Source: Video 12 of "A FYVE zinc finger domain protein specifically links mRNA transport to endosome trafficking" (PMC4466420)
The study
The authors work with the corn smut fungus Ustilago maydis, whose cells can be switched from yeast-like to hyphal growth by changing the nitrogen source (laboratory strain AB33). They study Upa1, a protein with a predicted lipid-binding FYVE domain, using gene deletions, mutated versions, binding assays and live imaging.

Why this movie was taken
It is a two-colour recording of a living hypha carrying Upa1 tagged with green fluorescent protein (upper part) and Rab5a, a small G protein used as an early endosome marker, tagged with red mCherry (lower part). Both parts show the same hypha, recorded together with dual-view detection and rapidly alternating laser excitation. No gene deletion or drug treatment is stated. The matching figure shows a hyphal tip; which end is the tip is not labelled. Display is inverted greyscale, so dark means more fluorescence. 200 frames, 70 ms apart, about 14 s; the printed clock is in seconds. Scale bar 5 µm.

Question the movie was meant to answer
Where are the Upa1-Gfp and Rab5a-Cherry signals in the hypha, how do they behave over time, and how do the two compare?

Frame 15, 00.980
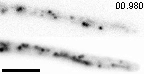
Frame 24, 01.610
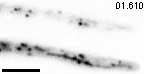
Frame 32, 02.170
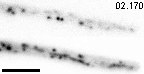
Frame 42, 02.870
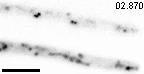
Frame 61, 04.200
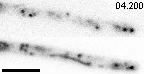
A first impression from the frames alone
A roughly 5 µm stationary Rab5a line has no matching Upa1, yet lies on the path used by motile Upa1 endosomes. Seen: a thin Rab5a line keeps nearly the same place and ends for many seconds, clearest in frames 42-86 and still recognisable around frames 143-160. Upa1 shows no matching line. Upa1 puncta on that side of the hypha run along the same path (frames 91-109, 119-131), and Rab5a clumps on the line come and go as they pass. Known: Rab5 usually marks puncta, though early endosomes can form tubules, and FYVE domains typically need PI3P. Inference: this may be a Rab5a-positive tubule stretched along a microtubule bundle, with too little PI3P or free binding surface to hold Upa1. It could also be Rab5a on another tubular organelle, such as vacuole or ER. The overlap with the traffic lane is the added point: track and tubule may share one scaffold.

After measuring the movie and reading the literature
A still Rab5a thread that lacks Upa1
In one fungal hypha, a still thread about 5 µm long carries the endosome marker Rab5a but no detectable line of Upa1, while endosomes carrying both proteins run beside it; it is probably late-endosome or vacuole membrane, though no marker for those was imaged.


The evidence that would name this structure is not available: no vacuole, Rab7, ER, tubulin or lipid marker was imaged, and there is no second Upa1/Rab5a movie. What follows concerns one thread in one hypha.

The thread itself is real. About 6-12 µm behind the tip, Rab5a-Cherry marks a curved thread some 5 µm long. It stays when moving endosomes are removed by a temporal median, and shows as a ridge along most of its length in 160 of 166 single frames. It begins as a thicker clump and is a thread by frames 11-13. Later it fades and shifts by up to about one pixel.

Upa1 forms no matching thread. On 449 motile endosome pairs the median Upa1/Rab5a ratio is 1.16; on the thread it is at most 0.12, and 7 of 7 peaks along it lie at or below 0.16 in frames 42-160. Most of the remainder is cytoplasm, and an artificial thread at 5% of the Rab5a strength would have raised the reading. Early on, one spot on the thread reads 0.40, where a Upa1 endosome pauses.

The shared-path claim is weaker. Endosomes run parallel but on the wall side, by 0.06-0.32 µm. This is close to the resolution limit, and the method can exaggerate the gap. The lane continues past both ends of the thread. A common scaffold is untested.

The likeliest identity is a stationary late-endosome or vacuole element. Six of ten other static Rab5a peaks in this hypha are equally poor in Upa1; four, three of them in the tip region, are not. The authors assigned the extra Rab5a-Cherry staining to late endosomes, and their Fig. 5A kymograph shows a static block in Rab5a only. Later work places Rab7 mainly on static late endosomes and vacuoles, with occasional Rab5a overlap, and finds a Phox lipid sensor on vacuolar membranes, so lack of PI3P is a weak account of the absence. Why Upa1 is absent remains unknown.

Evidence against generality: neither of two Rab5a-Gfp movies shows a lasting thread. The detector is not specific, since traffic lanes trigger it in the control movies and one lasting object appears in a Upa1-Gfp movie at the loosest setting. The Rrm4-Rfp movie argues only weakly against autofluorescence.

The printed clock makes endosomes twice as fast as the paper's own value, so the thread probably lasted about twice as long as printed.

What is left as new is small: a thread shape and a measured lack of Upa1, in one cell.

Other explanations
1. Rab5a early-endosome tubule along a microtubule bundle, lacking Upa1 (about 12%). For: parallel to the lane; a clump thins to a line. Against: offset up to about 0.3 µm (biased test); motile Rab5a and Upa1 signals mostly coincide (about 85-93% of mobile Upa1 carries Rab5a in the paper). No tubulin image.
2. ER, mitochondrion or other organelle receiving excess Rab5a-Cherry (about 13%). For: ectopic fusion used by this group. Against: local patches, not a network. Not excluded.
3. Rab5a-Cherry on microtubules (about 3%). Known for misplaced Rrm4. Against: line ends while lane continues.
4. Blur of traffic, autofluorescence or display artefact (about 7%). Against blur: ridge in 160 of 166 single frames, with a false-positive floor. Against autofluorescence: no lasting >3 µm object in Rrm4-Rfp Video 13, a single hypha, but it shows elongated signals in single windows and is not a label-free control. Raised from the first version for this reason.

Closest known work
PMC4466420 (source, opened): nearest. Same cell; reports extra Rab5a-Cherry staining as probable late endosomes and plots it as a static block. Left as new: that in this one hypha part of it is a 5 µm thread, with Upa1 at least tenfold lower per Rab5a than on motile endosomes.
PMC5415202 (opened, passages; Did2, U. maydis): Rab7 mainly on static late endosomes/vacuoles, distinct from but occasionally overlapping Rab5a; Phox sensor on endosomes and vacuolar membranes; in did2 mutants, static Rab5a tip accumulations lack comparable Rrm4 and Upa1 is hardly on endosomes. Differs: mutant tip cluster, not a thread in a hypha without a stated deletion.
PMC10124863 (opened, passages; Neurospora): tubular vacuoles and tube-like late endosomes near tips, Rab7 positive, Rab5 not observed. Differs in species and in the Rab5 result.
PMC4148197 (opened, passages; review): Rab5-to-Rab7 maturation in hyphae; no static Rab5a thread in the passages.
PMC9249222 (opened, passages): filamentous microtubule staining by misplaced Rrm4, not Rab5a.
Higuchi et al. 2014 did not come up in the searches and was not read; it may already show such late endosomes.

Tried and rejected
Moving spots blurred into a line: the line stays in medians and single frames. Hidden Upa1 line: injection test would detect 5-10%. Exact overlap with the lane: not supported. First elongated-object detector at a loose threshold fired in every other movie, including controls, so a persistence test was used instead; even that gave one object in Video 1 (Upa1-Gfp) at the loosest threshold, and the main line itself failed the strictest threshold. Static band-pass index across movies: uninformative, high in Video 1 too. Bleaching of line against puncta: not measurable with autoscaled frames. Pixel correlation of static Rab5a and Upa1, 0.61 in the line box, goes against full independence but is explained at least partly by shared hyphal shape and shared traffic; not used. The high-gain view of Video 15 hid faint signal.

